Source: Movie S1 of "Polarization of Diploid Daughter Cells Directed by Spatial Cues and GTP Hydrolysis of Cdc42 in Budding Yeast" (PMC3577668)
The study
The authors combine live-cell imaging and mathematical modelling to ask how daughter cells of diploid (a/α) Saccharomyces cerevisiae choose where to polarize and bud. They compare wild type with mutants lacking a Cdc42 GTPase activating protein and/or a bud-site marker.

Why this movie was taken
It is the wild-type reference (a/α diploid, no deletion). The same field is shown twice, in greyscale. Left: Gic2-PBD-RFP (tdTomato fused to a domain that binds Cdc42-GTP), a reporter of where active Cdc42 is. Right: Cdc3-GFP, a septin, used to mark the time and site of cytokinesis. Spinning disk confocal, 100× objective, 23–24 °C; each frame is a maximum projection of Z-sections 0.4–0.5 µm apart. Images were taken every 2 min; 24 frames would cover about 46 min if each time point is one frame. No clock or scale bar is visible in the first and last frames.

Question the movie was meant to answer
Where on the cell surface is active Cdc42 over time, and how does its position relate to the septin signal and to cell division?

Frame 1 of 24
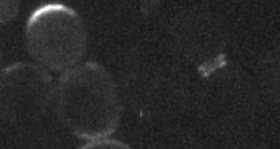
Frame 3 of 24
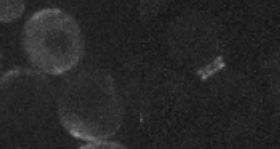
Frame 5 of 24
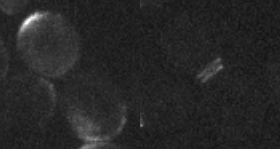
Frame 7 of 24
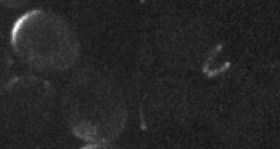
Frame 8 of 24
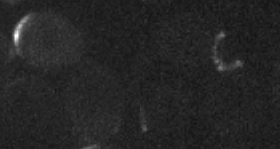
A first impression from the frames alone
Daughter empties her distal Cdc42 cap, shows weak proximal activity, then rebuilds the distal cap before the cells hinge apart. Seen: the distal Gic2-PBD crescent of frames 1-2 collapses by frames 3-4, the cytoplasm brightens, and the only cortical enrichment is weak and beside the septins. A strong distal cap is back at frame 5, while Cdc3 is still two parallel bands. Known: Rga1 excludes Cdc42 from the division site and distal landmarks act through Rsr1. Inference: the cell may reset polarity around cytokinesis, so the poles compete before landmark and GAP decide. The distal G1 axis would then be re-chosen, not inherited from bud growth. It happens only once here.

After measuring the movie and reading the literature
Yeast daughter drops, then rebuilds, its polarity cap
In the one wild-type yeast daughter filmed, the patch of active Cdc42 at the end far from the mother nearly vanishes for two frames around division while a weak patch shows at the division site, and then the far-end patch returns, which is the sequence the source paper already reports.

What cannot be tested comes first. There is one wild-type movie with one daughter going through this event, so the cause and its frequency in wild type cannot be measured from these files.

The event itself is real, with one correction. The strong Cdc42-GTP cap at the far end of the daughter falls from 192 grey levels at frame 1 to 57 and 37 at frames 3 and 4, then returns to 156 and 197 at frames 5 and 6. A weak signal beside the septins is present in frames 3 and 4: it exceeds all 28 equal-width windows of side cortex, and lies on the daughter's own edge. But the first reader's claim that this was the only cortical enrichment holds only for frame 4. At frame 3 the far end is still slightly brighter than the neck side, and a faint remainder may persist at frame 4. The cell interior brightens by about a third, yet accounts for only about 60% of the lost cap signal. Septin sharpness is steady and the signal recovers, so loss of focus and bleaching are unlikely. The septin bands remain parallel through frame 6 and hinge at frame 7.

None of the four other movies shows loss and return, and all are mutants. Three lose the distal cap and keep proximal signal (S2, S4, faintly S5); one rga1 daughter, S3, keeps its cap throughout. The paper says about 16% of rga1 daughters also follow the wild-type sequence.

This is the source paper's own result. It reports bud tip, then neck, then distal pole in 15 of 15 wild-type movies, and describes signal at both poles at an intermediate stage. Fig. 1B prints this cell and marks the proximal signal in frame 3. Fig. 4B draws the sequence as pattern 1. Fig. 2 simulates two competing poles settled by landmarks and a GAP, starting from proximal signal.

For the interpretation, loss and re-formation of the cap are seen. A fresh choice of axis is not: the cap returns to the same pole within scatter, and the paper's bud8 mutants suggest that pole stays marked. Competition as the cause is inference from modelling and mutants. What remains beyond the text is that the cap returned two frames before hinging in one cell, already visible in the printed figure. It is of low interest as a discovery.

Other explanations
Focus or stage shift: about 3%. Against: septin sharpness steady (high-frequency variance 19-22, frames 1-6), and the cell interior brightens as the cap falls. For: about 40% of the lost cap signal is not recovered elsewhere, and projection depth is not stated.
Reporter released or redistributed without a change in Cdc42-GTP: about 3%. For: PBD is a binding reporter and the interior brightens. Against: its position changes with genotype.
Cap thinned but never fully lost: about 2% as a full explanation. For: 57 at frame 3 and 1.7 SD at frame 4. Against: a fivefold fall.
Bleaching or display scaling: under 1%. Signal recovers at frames 5-6 and background is steady.
Proximal signal is bleed from the mother: rejected by the radial profile.

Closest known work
Nearest: PMC3577668 (source; opened): same movie, same sequence, same competition model. Differs only in giving no intensity trace.
PMC7328677 (review; passages read): cites the source; Rga1 inactivates Cdc42 at the division site; cites Atkins 2013 on Cdc42 inhibition at mitotic exit, not opened.
PMC3582507 (passages read): Gps1 and Rga1 inhibit Cdc42 at the old neck; about the neck, not the distal cap.
PMC3730058 (passages read): same reporters, Cdc42 flashes near the neck before cytokinesis; mothers only.
Left as new: nothing beyond a timing detail in one cell.

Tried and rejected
Cap relocation: about 15 deg, within later scatter. Bleaching, scaling and defocus: do not explain the dip. Mother bleed: rejected. Pure redistribution: not supported, only about 60% accounted for. First run on the other movies crashed after S2 and was redone; outlines there were fixed circles, so values show pattern only. Five searches found nothing nearer than the source. My first draft repeated the reader's 'only enrichment beside the septins' for frames 3-4; a check corrected it for frame 3.

